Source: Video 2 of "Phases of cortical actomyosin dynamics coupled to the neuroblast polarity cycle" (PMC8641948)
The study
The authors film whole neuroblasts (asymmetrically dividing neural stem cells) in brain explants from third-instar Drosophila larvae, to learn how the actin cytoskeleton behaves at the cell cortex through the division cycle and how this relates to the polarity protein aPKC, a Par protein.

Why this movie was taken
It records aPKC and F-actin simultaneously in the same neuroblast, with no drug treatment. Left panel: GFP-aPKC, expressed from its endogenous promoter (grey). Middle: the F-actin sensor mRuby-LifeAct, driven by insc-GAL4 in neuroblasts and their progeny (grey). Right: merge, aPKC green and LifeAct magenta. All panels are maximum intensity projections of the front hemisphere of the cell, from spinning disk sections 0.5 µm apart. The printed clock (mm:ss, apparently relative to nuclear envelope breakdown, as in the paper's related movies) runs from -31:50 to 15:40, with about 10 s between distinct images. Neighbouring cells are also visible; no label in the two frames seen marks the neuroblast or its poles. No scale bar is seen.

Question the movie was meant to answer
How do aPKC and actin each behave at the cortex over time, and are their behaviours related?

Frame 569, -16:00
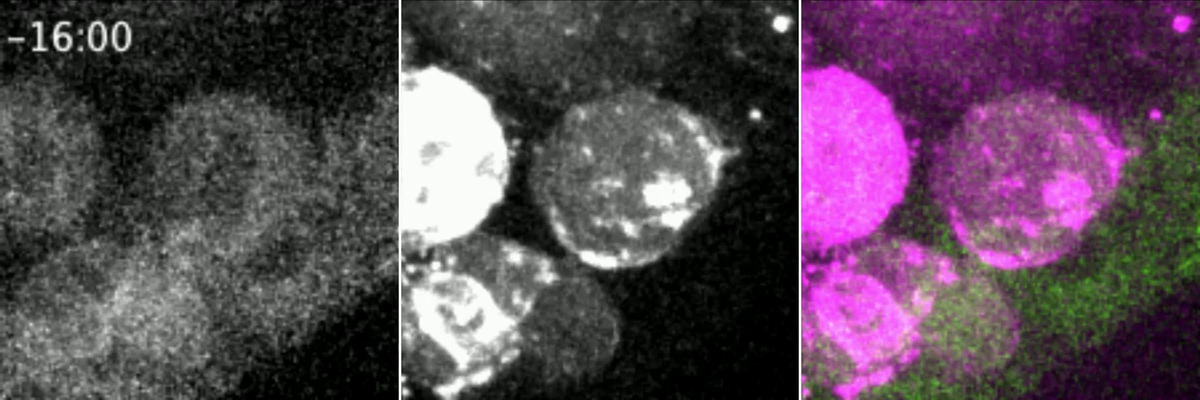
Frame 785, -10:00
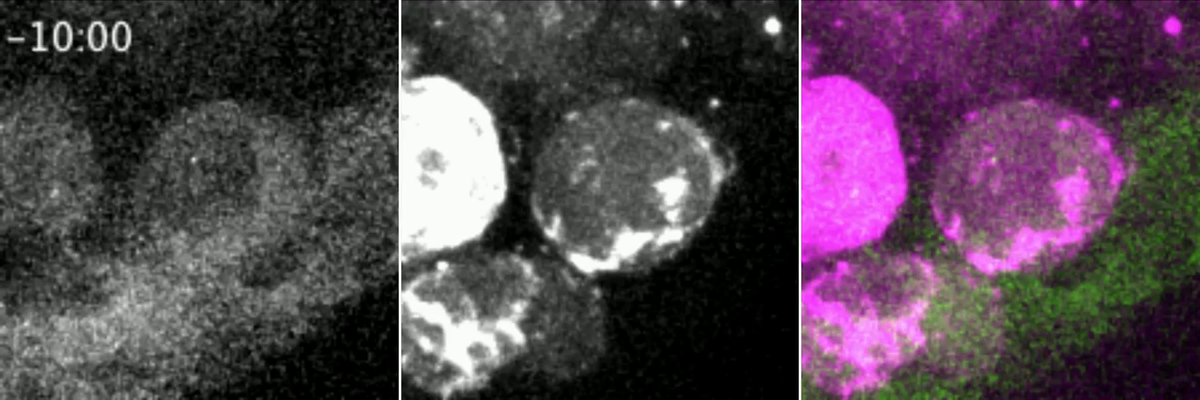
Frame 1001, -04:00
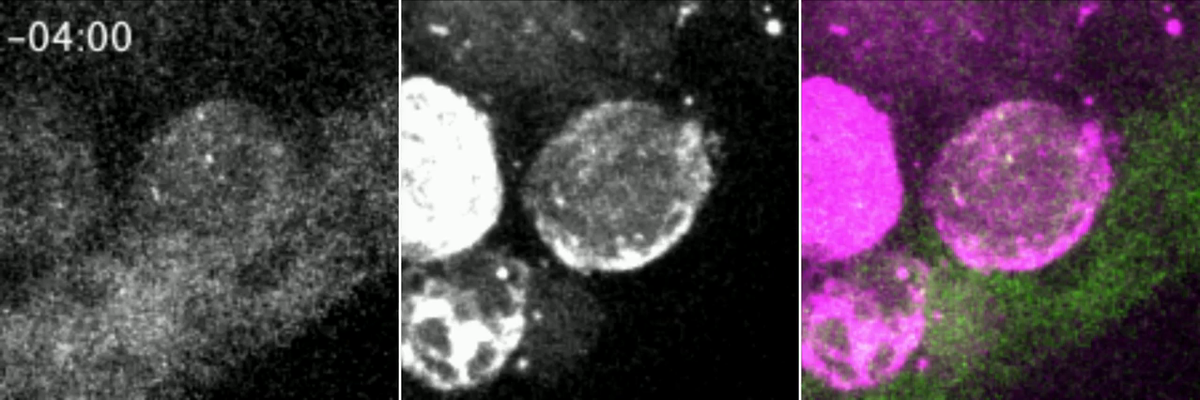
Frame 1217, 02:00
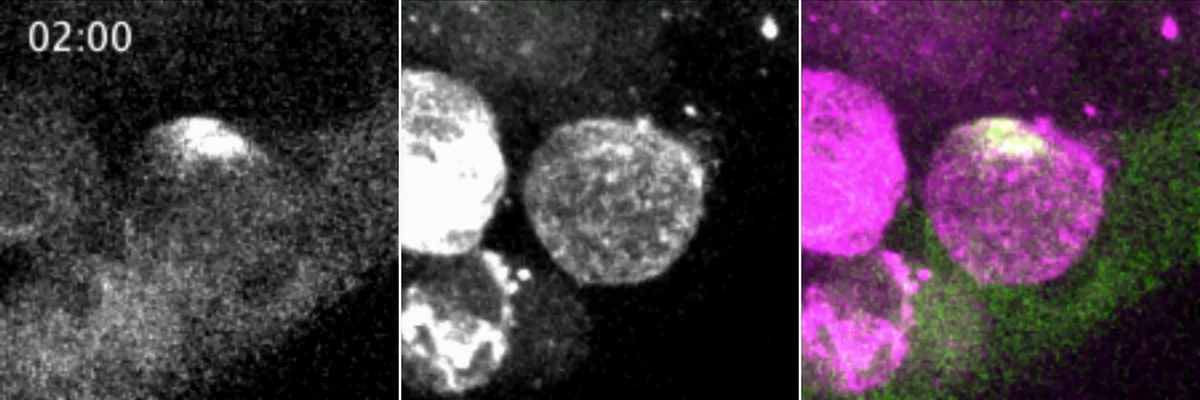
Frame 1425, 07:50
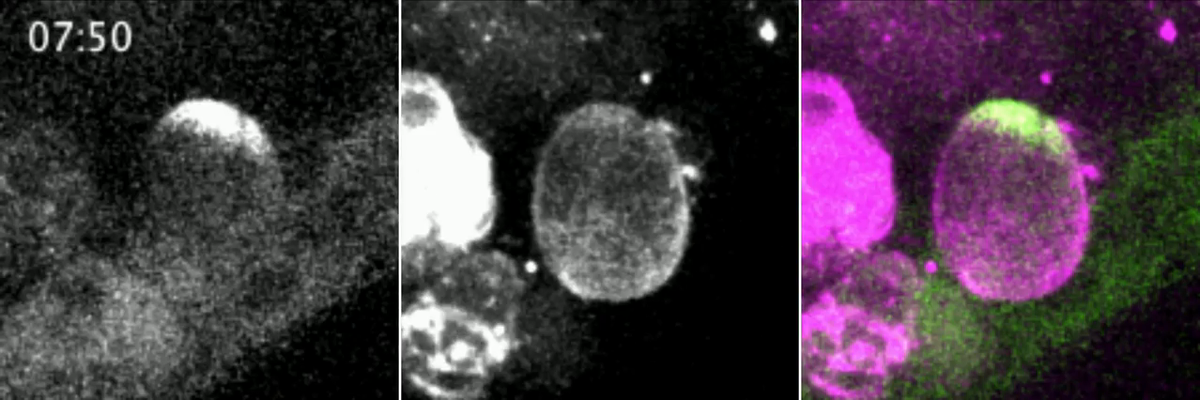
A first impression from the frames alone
Late actin pulses travel along the same axis, and in the same direction, as the later mitotic flow. In the notes, late-interphase pulses light the lower surface first and the upper rim about 20 to 30 s later. From about -02:20 a lasting network moves continuously in that same direction as aPKC gathers. Pulses were less consistently directed earlier (around -27:00 to -24:40). Wave direction may therefore become biased before any aPKC cap is visible, so an apical-basal cue could already act on the actin machinery. Alternatively the actin-rich lower edge may simply start the waves. Wave propagation and material flow are different processes, so a shared direction suggests a common cue but does not show one.

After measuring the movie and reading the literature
Late actin pulses do not foreshadow polarity axis
In this fly neural stem cell, waves of actin ran roughly toward the future "top" of the cell for several minutes, but none of the 11 clearly moving waves just before the lasting upward flow, in three cells, ran that way, so wave direction did not predict the later polarity axis.

The first reader saw late-interphase actin pulses light the lower surface of this neuroblast and then its upper rim, the direction in which actin later flows as aPKC gathers, and suggested that a polarity cue might already steer the waves. Whether any cue acts cannot be tested here: there is no movie with aPKC or Bazooka depleted, and only three untreated cells are sampled fast enough.

Part of the observation is real. Waves cross the front of the cell every 60-80 s. Between -15 and -6:40, six of six usable pulses head within 45° of the future cap, on average 29° to its right; a seventh swells in place. Earlier pulses scatter.

It fails just before the flow. Zero of the three last pulses (-6:00, -5:00, -3:50) head apically: one goes sideways and two go toward the basal side. The lasting movement then begins: surface texture drifts apically from about -3:20, faster from -2:00, and reverses in anaphase. During the pulses the same measurement finds no apical drift, so the waves are not simply an early, weak form of that flow.

In the two other cells, zero of eight usable pulses in the same last four minutes head apically. In Video 3 they run along the equator almost identically each time; in Video 1 three of four run toward the progeny. Both cells then show the same apical drift. Together that is 0 of 11 pulses in three cells. The evidence is not all one way: from -15 to -6:40, 9 of 17 usable pulses are apical, from two of the three cells, so a bias that appears and is then lost remains possible. A cruder fit also gave different angles for some single pulses. By eye, Video 1 waves often move toward the actin-rich basal edge rather than from it, which argues against that edge as a general source.

The source paper already says pulse direction is highly variable and often equatorial, and that actin turns apical only near nuclear envelope breakdown. Its Figures 1E, 4B and 5 show this and Figure 2A' plots this cell. A companion study also found no clear directionality of the interphase membrane.

I conclude, at about 80%, that in these three cells pulse heading is not tied to the later axis and that the aligned stretch in this one is a passing match. A tendency of pulses to repeat one path is only a hint: the shuffle test is not significant in any of the three cells. Limits: front-half projections, and image-up assumed apical in Videos 1 and 3.

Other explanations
1. An apical-basal cue biases late waves (first reader): about 10%. For: 9 of 17 earlier pulses apical over three cells, 6 of 6 here. Against: 0 of 11 in the last four minutes before flow. A cue acting only from -15 to -7 min, then lost, is not excluded.
2. The actin-rich basal edge or progeny contact starts the waves: about 10% as a general rule. For: several waves here start at the actin-rich lower left. Against: in Video 1 several waves start at the upper or side edge and move toward the bright progeny; in Video 3 late waves start at the right edge (judged by eye). It may hold in this cell.
3. Short-term memory, each pulse following the last path: can coexist with the best explanation. Successive headings are more alike than random angles (mean cosine 0.66, 0.41, 0.55; p = 0.0004, 0.029, 0.003), but shuffling each cell's own headings gives p = 0.076, 0.066, 0.061, not significant in any of 3 cells. Memory and fixed cell shape are not separated.
4. Imaging artefact: under 5% for the usable headings, which are stable over 54 settings. Rim cortex seen edge-on may exaggerate step size.

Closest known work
Nearest, opened and read: PMC8641948 (source). Same pulses, same variable or equatorial direction, same switch to apical flow. Left as new: only per-pulse headings in three of its movies, including the aligned stretch in Video 2.
PMC8174105 (opened at passages): interphase membrane features 'lacked any clear directionality', then move apically in early prophase. It follows membrane, not actin pulses.
PMC10331462 (opened at passages): apical SCAR/Arp2/3 protrusions at mitotic entry; cites a rotating actin wave in HeLa cells; the passages read give no interphase wave headings.
Abstracts only: PMC6524966 (actin-dependent aPKC flow), PMC5680339 (anaphase myosin flow), PMC13281794 and PMC11378572 (cortical Cdc42 and actin waves in mast cells).

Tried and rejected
Plane fit to arrival times with an 80 s window: neighbouring pulses leak in and r2 is low; its contrary angles are listed under details. First pooled tally: my hand list left out small-shift pulses by one base setting and also omitted a Video 1 pulse at -2:30 (15°, shift 0.31 R), which made Video 1 look tighter (R 0.99) than it is (0.67); replaced by one automatic rule in a check. Threshold masks leaked into neighbours, so hand-placed ellipses were used and varied. The aPKC trace from those masks has a step near -8:50 that may be a mask error, so it was not used for timing.

